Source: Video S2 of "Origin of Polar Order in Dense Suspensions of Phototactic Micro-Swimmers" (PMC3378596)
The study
The authors confine dense suspensions of the wild-type, two-flagellated green alga Chlamydomonas reinhardtii in PDMS microfluidic channels coated with albumin, film them with and without an LED at the end of the channel, and measure cell velocity, direction and density at different suspension densities.

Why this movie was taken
It is the condition without the phototactic light stimulus ("dark"), to compare with a movie made with the LED on. Top panel: bright-field view under red light, x6 objective; no fluorescent marker is used, and the cells (about 10 µm across) appear as dark round bodies. Bottom panel: cell density, in cells/cm³ (axis 0 to 2 x 10^8), against position X along the main axis of the channel (0 to about 750 µm), plotted for the frame shown above. Movies were recorded at 30 frames per second; no clock is printed, and the playback speed of this file is not stated.

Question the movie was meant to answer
Without a light stimulus, how do the cells move, and how is cell density distributed along the channel over time?

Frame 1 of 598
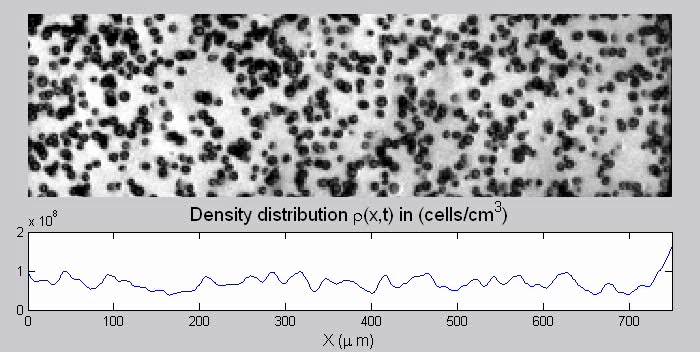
The channel holds a dense suspension of Chlamydomonas, single algae that each swim by beating two front flagella in a breaststroke, too fine to resolve here. In other work, a swimming cell rotates about its axis so that its eyespot scans the surroundings; channelrhodopsins beneath the eyespot sense mainly blue-green light, and the resulting calcium signals unbalance the two flagella and steer the cell. Red light barely drives these receptors, so the cells can be filmed with little directional cue. Without that cue, cells typically swim fairly straight, with occasional turns, and spread like random walkers. The movie tests whether crowding alone, through collisions and the flows each swimmer creates, can align or concentrate them.

At the start the population shows no large-scale gradient: cells fill the channel, and density fluctuates around 0.7 x 10^8 cells/cm³, mostly between 0.4 and 1. That is roughly 4% of the volume if cells are 10 µm spheres, leaving neighbours about two diameters apart. Touching or overlapping bodies need not be adhering, since cells at different depths project together. The density rise at the far end coincides with a dark border, so it may be shading rather than accumulation. Swimming direction cannot be read from one frame.

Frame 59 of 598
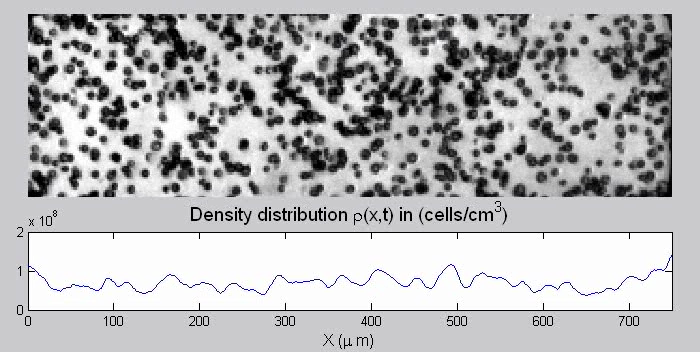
The algae are swimming actively and keep remixing the suspension without building a gradient. If the file keeps the 30 frames/s recording rate, cells that can be followed move at about 73 µm/s in projection, close to the 78 µm/s reported for this species in other work (PMC5471259). Hardly any arrangement of neighbours from the start survives: the crowded patch near 250–320 µm has loosened and reformed differently, and new loose groups lie near 400 and 490 µm. Mean density stays close to 0.7 x 10^8 cells/cm³. A local peak near 300 µm reached about 1.3 x 10^8 and was gone within about ten frames, too brief for lasting aggregation.

Swimming takes all directions, but not quite evenly: about 60% of the moving cells head toward the near end. That slight lean has not shifted the density. A small minority, perhaps 30 dark bodies, stays in place for tens of frames, for example near 45, 68 and 490 µm; they are probably cells stuck to a surface or not swimming. The rest form groups when paths cross or cells overlap in depth. The far-end rise persists while interior peaks come and go, which fits shading, although cells lingering at a wall remain possible.

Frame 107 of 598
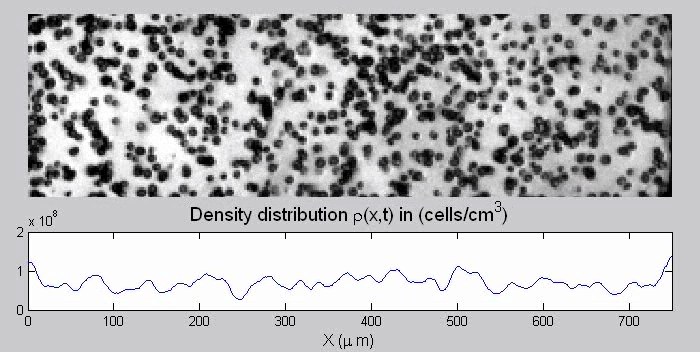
The cells are still swimming and reshuffling without collective concentration. Almost no neighbour arrangement lasts: a peak of about 1.2 x 10^8 cells/cm³ near 400 µm has already flattened into a broader rise, while a sparse band near 250 µm has dropped to about 0.3 x 10^8. At the speed measured here, roughly 75 µm/s if the file keeps the 30 frames/s recording rate, a swimmer crosses about 20 µm in eight frames, comparable to the distance to its neighbours, so swimming alone could produce this turnover.

The field contains perhaps 500–600 cells, so a 20 µm slice would hold about 15. Independent swimmers would then vary by roughly a quarter of the mean, close to most of the ripples here, so neither attraction nor alignment is needed to explain them. The middle of the channel stays slightly denser, but uneven illumination could contribute. Density now also rises at the near end, making an edge effect plausible at both ends.

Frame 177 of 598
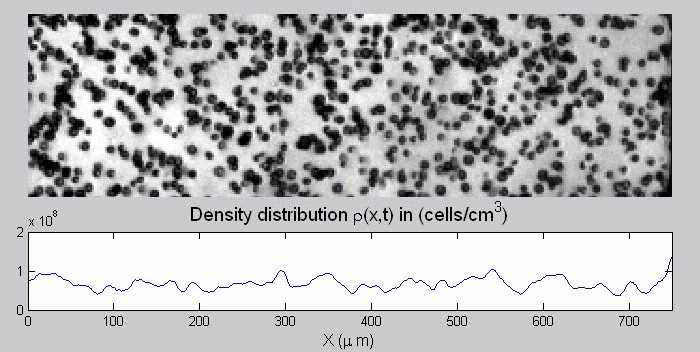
The algae keep swimming and exchanging places, and without a phototactic cue the population still shows no net shift toward either end. Density remains near 0.7 x 10^8 cells/cm³, and the crowded and open patches near the first end are rebuilt every dozen frames or so. About 62% of moving cells head toward the near end, so a mild lean in direction exists even though the density stays level.

The slight mid-channel excess noted earlier did not last: 380–500 µm is now close to average. A rise near 340 µm reached about 1.2 x 10^8 and shifted some 30 µm toward the near end in about twelve frames, as fast as the cells swim, while most of the few cells that could be followed inside it swam that way. It was therefore partly a passing group, although nearly motionless bodies beside the channel edge near 328–340 and 360 µm keep this spot somewhat dense after the group has passed. 

The rise at the near end comes and goes, which weakens the case for a fixed edge effect there. The far-end rise persists at varying height, consistent with constant shading plus cells visiting the wall.

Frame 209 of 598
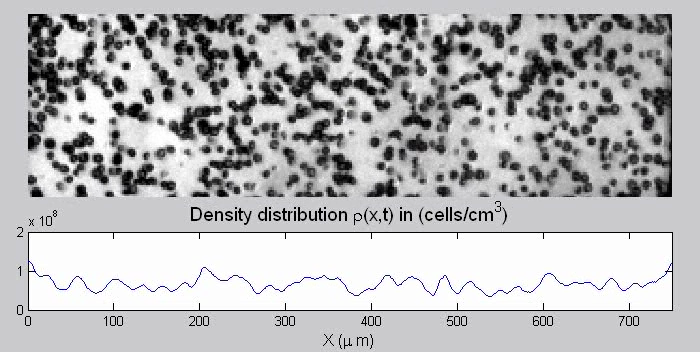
The algae continue to exchange neighbours throughout the channel, and swimming without a light cue still produces no clear channel-wide gradient: mean density holds near 0.7 x 10^8 cells/cm³. The crowd near 540 µm has dispersed, falling from about 1.0 to 0.4 x 10^8, while another has formed near 205 µm. If playback matches recording, a cell swimming at 75 µm/s could cover roughly 80 µm in this interval, enough to erase such patches without any collective response.

The region around 320–360 µm stays modestly crowded but keeps changing shape. Most cells there pass through, yet a few bodies along one side near 328–361 µm hold their places, so stuck or barely moving cells probably help to keep this spot above average.

Density at the near end has stayed raised for most of this interval, reaching about 1.2 x 10^8 as cells crowd there. The earlier "comes and goes" description therefore needs softening, but a local rise is not by itself evidence of directed migration.

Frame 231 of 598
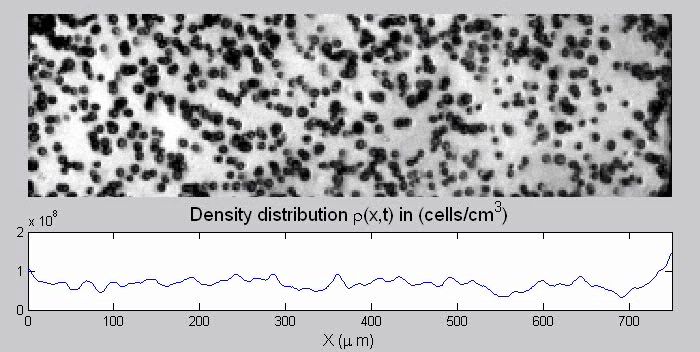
The algae keep dispersing crowds by swimming, but the population now leans slightly toward the near end: density averages about 0.71 x 10^8 cells/cm³ over the first 400 µm and 0.65 beyond. Chance movement of cells could produce a tilt this small, although about 60% of moving cells do head that way. The crowd near 205 µm spread into a plateau of about 0.8–0.9 x 10^8 within roughly ten frames. The modest excess at 320–360 µm has mostly gone, with that stretch near 0.5, so passing swimmers made up most of it; the narrow peak left at 360 µm coincides with a few bodies that are not moving.

One patch changed slowly: a sparse zone near 550 µm stayed around 0.3–0.4 throughout, although cells could swim several tens of micrometres in that time. Cells probably enter and leave it at similar rates; since a crowd stood near there earlier, a permanently avoided spot is unlikely.

At the far end, density rose from about 1.2 to 1.45 while the stretch near 690 µm thinned to 0.3. Constant shading cannot explain that increase, so some cells probably gathered near the border, perhaps slowed by contact if it is a wall.

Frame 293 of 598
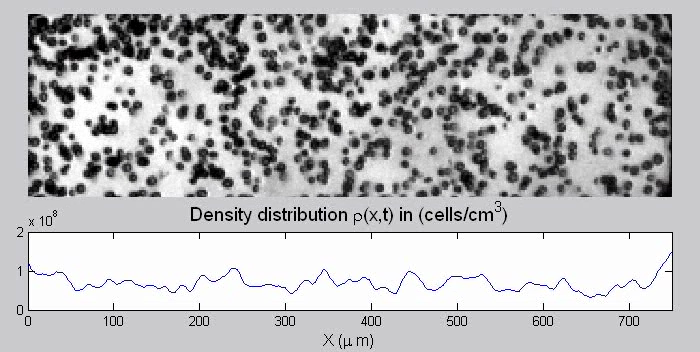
The algae swim in all directions with a mild lean toward the near end, about 62% of moving cells, and the suspension keeps its mean near 0.7 x 10^8 cells/cm³. The slight density tilt is a little stronger, about 0.72 over the first 400 µm against 0.62 beyond, far weaker than a phototactic pile-up. The slow sparse zone near 550 µm refilled to about 0.6, thinned again to 0.3, then partly recovered, which supports cells constantly entering and leaving it. A crowd near 245 µm rose to about 1.2 and was only slightly lower ten frames later.

Across the channel's width, the cells are less evenly mixed than the plot suggests, because it averages over that width. In the first 100–200 µm, cells repeatedly crowd toward one side while the middle reopens after being partly filled. The moving cells also lean toward that side, so a weak directional bias or slow circulation could feed the crowd, with wall contact or chance as alternatives.

The far end stays at 1.4–1.65, while the stretch around 630–700 µm is mostly below average. Cells lingering at the border might contribute, but uneven lighting could produce a similar pattern.

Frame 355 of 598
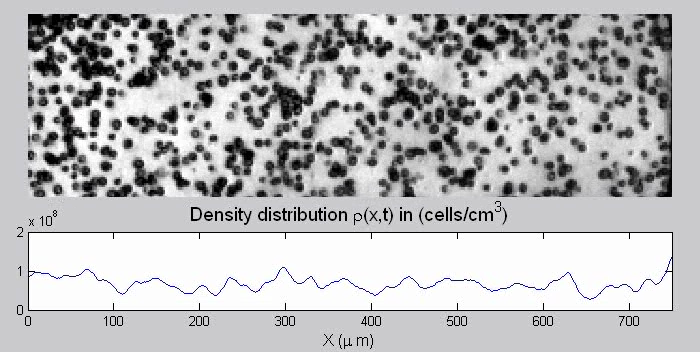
The algae keep erasing crowds as they swim, with only a mild common lean: about 59% of moving cells head toward the near end. Mean density holds near 0.7 x 10^8 cells/cm³, and the slight tilt toward that end has eased to about 0.71 against 0.66. The crowd near 245 µm dispersed within about 20 frames, and another near 370 µm reached about 1.1 and was gone ten frames later.

Some places recover repeatedly. Near 445 µm, density often returned to 0.9–1.05, and several dark bodies there, at about 441–451 µm, stay in place throughout while swimmers pass around them. Stuck or barely moving cells therefore probably contribute to this recurring crowd. Cells around 300–320 µm have held near 1.0 for the last 20–30 frames even as their arrangement changed, so replenishment by arriving swimmers fits better there.

In the first 200 µm, cells refilled the open middle, and smaller gaps then appeared elsewhere, which argues against a fixed empty zone. One side there still stays crowded. The far-end rise eased to about 1.2 before partly recovering, while a sparse zone persists around 650–700 µm, so the two may share a wall or lighting cause.

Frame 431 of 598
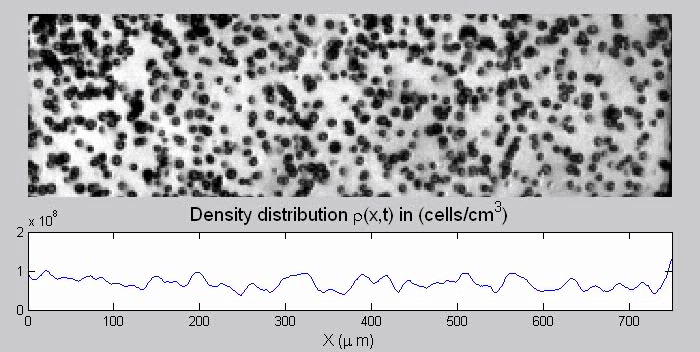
The algae keep mixing the suspension by swimming, and after 431 frames the density variation has not grown: it still ranges mostly from 0.4 to 1.0 x 10^8 cells/cm³ around the same mean. If crowding drove aggregation, dense groups should capture neighbours and coarsen; instead they keep exchanging cells.

Cells refilled the sparse zone at 650–700 µm to about 0.85 at one point and it later stayed mostly between 0.5 and 0.7, so a fixed lighting or wall cause is now less likely there. The crowd near 300–320 µm fell to about 0.8, thinned beside it to 0.4, then reformed near 0.95, which fits chance replenishment. One side of the first 100 µm loosens but crowds again, so a local bias remains possible there.

About 60% of moving cells still head toward the near end, yet the population does not pile up there. So far, whenever the near half gained cells the far half lost them while the total barely changed, as expected of a nearly closed chamber. Cells must therefore return by turning at the ends, or in a layer that is harder to follow.

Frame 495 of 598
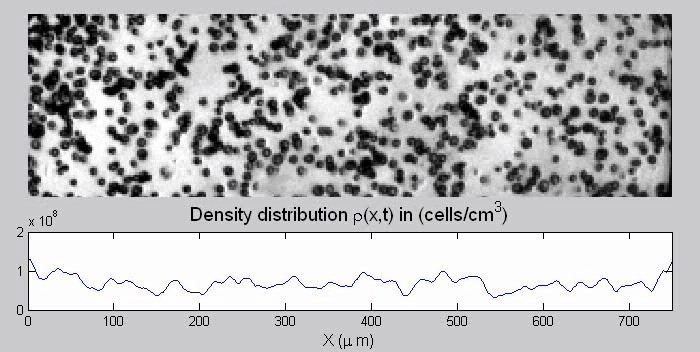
The algae keep breaking up and rebuilding groups as they swim, while the suspension stays near 0.7 x 10^8 cells/cm³ with only a slight excess toward the near end, about 0.71 over the first 400 µm against 0.65 beyond. Touching cells form short chains and clusters that are mostly unrecognisable about ten frames later, so most contacts are probably encounters or overlaps in depth rather than adhesion. The recurrent crowd at 300–320 µm thinned to about 0.3 before refilling, which fits chance replenishment.

Two places are steadier. Near 470–490 µm a peak of 0.9–1.0 held from about frame 442 onward although most neighbours kept changing; a pair of bodies at about 489 µm has stayed in place for hundreds of frames, so immobile cells add to the arrivals there. In the first 60 µm, density stayed mostly at 0.8–1.1 and reached about 1.3 at the edge, with crowding now extending from one side toward the middle. The bright background makes shading an unlikely cause, so more cells probably linger or arrive there. The lean of swimming directions toward this end, about 60% of moving cells, could feed it, as could wall contact, slow flow or chance.

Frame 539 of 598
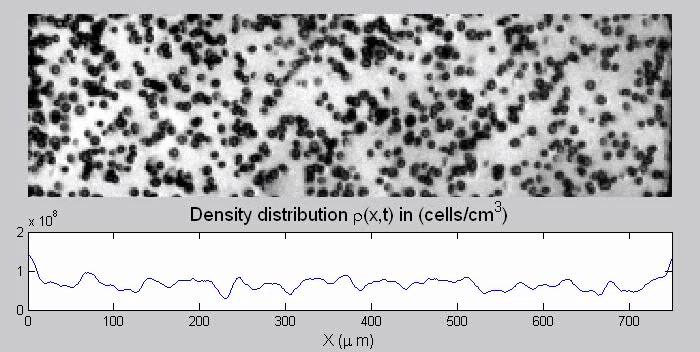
The algae have dispersed the crowd that had been spreading through the first 60 µm. Density there drifted from about 0.8–1.1 down to 0.6–0.8 x 10^8 cells/cm³ over some 40 frames, while dense knots of cells broke into looser, changing groups. This weakens the earlier suggestion that cells linger across that whole stretch, and it happened although about 62% of moving cells still headed toward this end, so that lean alone does not hold a crowd here. A rise to 1.4 remains only in the outermost 10–15 µm. With a similar narrow rise at the far end, a boundary effect in the density estimate is possible, as well as wall contact.

Elsewhere, a thinned zone near 700 µm fell to about 0.25, then partly refilled to 0.5 within some 12 frames. At 350–380 µm density peaked at 0.9–1.1 for about 30 frames while most of the arrangement changed; a few bodies near 352–357 and 393 µm did not move and probably help to sustain it. The 470–490 µm excess eased to about 0.8. With the mean still near 0.7, swimming and exchange plus this small immobile fraction are sufficient to explain the distribution.

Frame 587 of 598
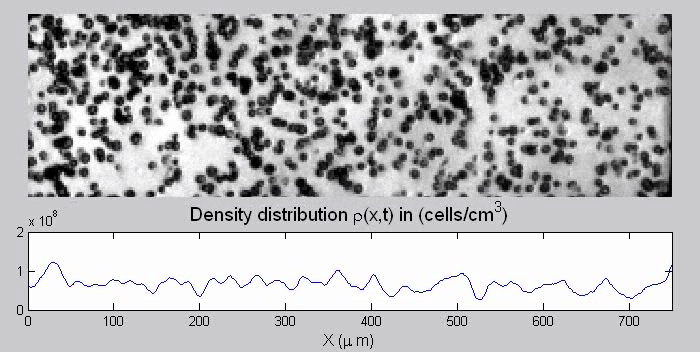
The algae keep redistributing by swimming, and near the end of the movie the ripples are little larger than at the start, but a slight tilt remains: in this interval density averages about 0.72 x 10^8 cells/cm³ over the first 400 µm and 0.63 beyond. About 60% of moving cells head toward the near end, which agrees with the tilt, although chance could produce one this small. Cells crowded the first 80 µm again, to about 1.0, then loosened, leaving a peak of 1.2 near 30 µm. Meanwhile the outermost near-end density fell steadily from 1.4 to 0.6, so the fixed boundary effect suggested earlier is unlikely there; cells coming and going explain it better. The far-end rise persists at 1.1–1.2, so shading or wall contact remains possible.

Gaps also turn over. Cells refilled a zone near 660 µm from about 0.2 to 0.7 while another thinned near 700 µm. Along one side at 100–200 µm, an open area has lasted some 16 frames although the cells within it changed, suggesting balanced entry and exit. Crowding alone has produced no lasting strong concentration here.

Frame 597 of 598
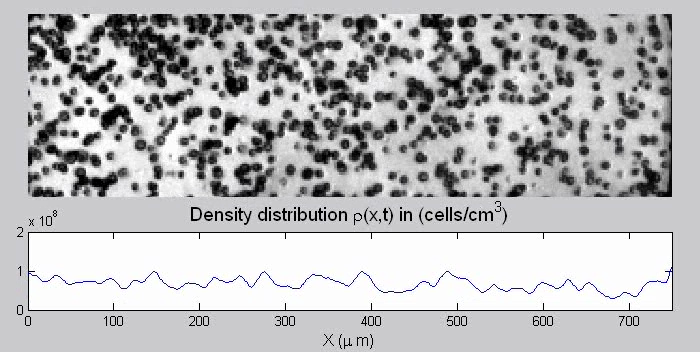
The algae finish the movie as they began it, swimming out of crowds and into gaps with no steep gradient building. The 30 µm crowd flattened from 1.2 to about 0.9 x 10^8 cells/cm³ as the near edge rose from 0.6 to 0.95, so cells probably spread back toward the end of the chamber. Cells partly refilled the gap near 525 µm and broke up the open area at 100–200 µm. A chain at that area's border gave way to a compact knot near 95 µm that lasted several frames, then stretched, suggesting a brief encounter or overlap rather than firm adhesion.

Two features qualify "no gradient". The crowd at 480–500 µm held at 0.95–1.1, partly because a few bodies there have not moved for hundreds of frames. And the first 400 µm averages roughly 0.75 against 0.6 beyond, the strongest form of a tilt that has been present, on and off, since about frame 200. The weak lean of swimming directions toward the near end points the same way, but a chance imbalance of about 5% of the cells between the halves would look similar. Without the LED, crowding produced mainly shifting, local density changes.

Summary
Each Chlamydomonas cell swims by beating two flagella, which are too fine to resolve here. In other work, blue-green light sensed beneath the eyespot unbalances the flagella and steers the cell; red light drives this poorly. With no LED, the population kept mixing: most cells swam at about 75 µm/s in projection, neighbours changed almost completely within about ten frames, and mean density stayed near 0.7 x 10^8 cells/cm³ across all 598 frames (about 20 s if playback matches the 30 frames/s recording, which the speed supports).

Crowds formed and dispersed. One near 540 µm (frame 177) had gone by frame 209, and one near 245 µm (frame 293) dispersed within about 20 frames. Crowding in the first 60 µm lasted longer, through frame 495, then loosened by frame 539 and later returned in part. Gaps also refilled. Ripples stayed mostly between 0.4 and 1.0 x 10^8, without coarsening into larger clusters, so most contacts were probably encounters or overlaps in depth. About 30 bodies at any time stayed in place for tens to hundreds of frames, and several recurrent crowds sit around them.

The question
The density half is fairly clear: cells stay spread along the channel, with shifting local ripples and no pile-up (compare frames 1, 177, 293, 495 and 597). From about frame 200, however, the first 400 µm is slightly denser than the rest, about 0.71 against 0.65 and finally 0.75 against 0.6. An imbalance this small could be chance. The far-end rise is present throughout, at varying height, and coincides with a dark border, so shading may inflate it.

For movement, cells swim in all directions, but not evenly: about 60% of the moving cells that could be followed head toward the near end, a net drift near 12 µm/s with a polar order of about 0.2. In the companion movie with the LED on, the order reaches about 0.5 and the population crosses the chamber. Beyond about 30 µm, neighbours are no more aligned than this shared lean predicts; closer pairs overlap too often to judge.

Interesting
1. A steady 12 µm/s drift should carry cells some 240 µm and pile them up, yet only a few percent changed halves, and the total hardly varied. The darkest cells lean most strongly toward the near end while the palest lean slightly the other way, so cells may circulate between depths, by slow flow or by direction biases that differ with depth. A change of contrast with heading could also contribute. Low to moderate confidence. Test: add passive beads and film at several focal depths, with the chamber rotated relative to the lamp.

2. Immobile bodies lie along 310–520 µm (for example near 340–361, 391, 441–451 and 489–505 µm), where crowds kept returning. They may be cells held by their flagella; in other work red light weakens such adhesion without abolishing it (PMC7759384). Moderate confidence that they contribute; their nature is uncertain. Test: change the coating and compare with a strain lacking flagella.

3. Cells repeatedly crowd one side of the first 100–200 µm (frames 293, 495, 597), which the width-averaged plot hides; swimming directions lean toward that side too. Elsewhere the ripples match independent swimmers, roughly a quarter of the mean in a 20 µm slice. Low to moderate confidence in a cause. Test: map density in two dimensions over longer recordings and several suspension densities, against a random expectation.

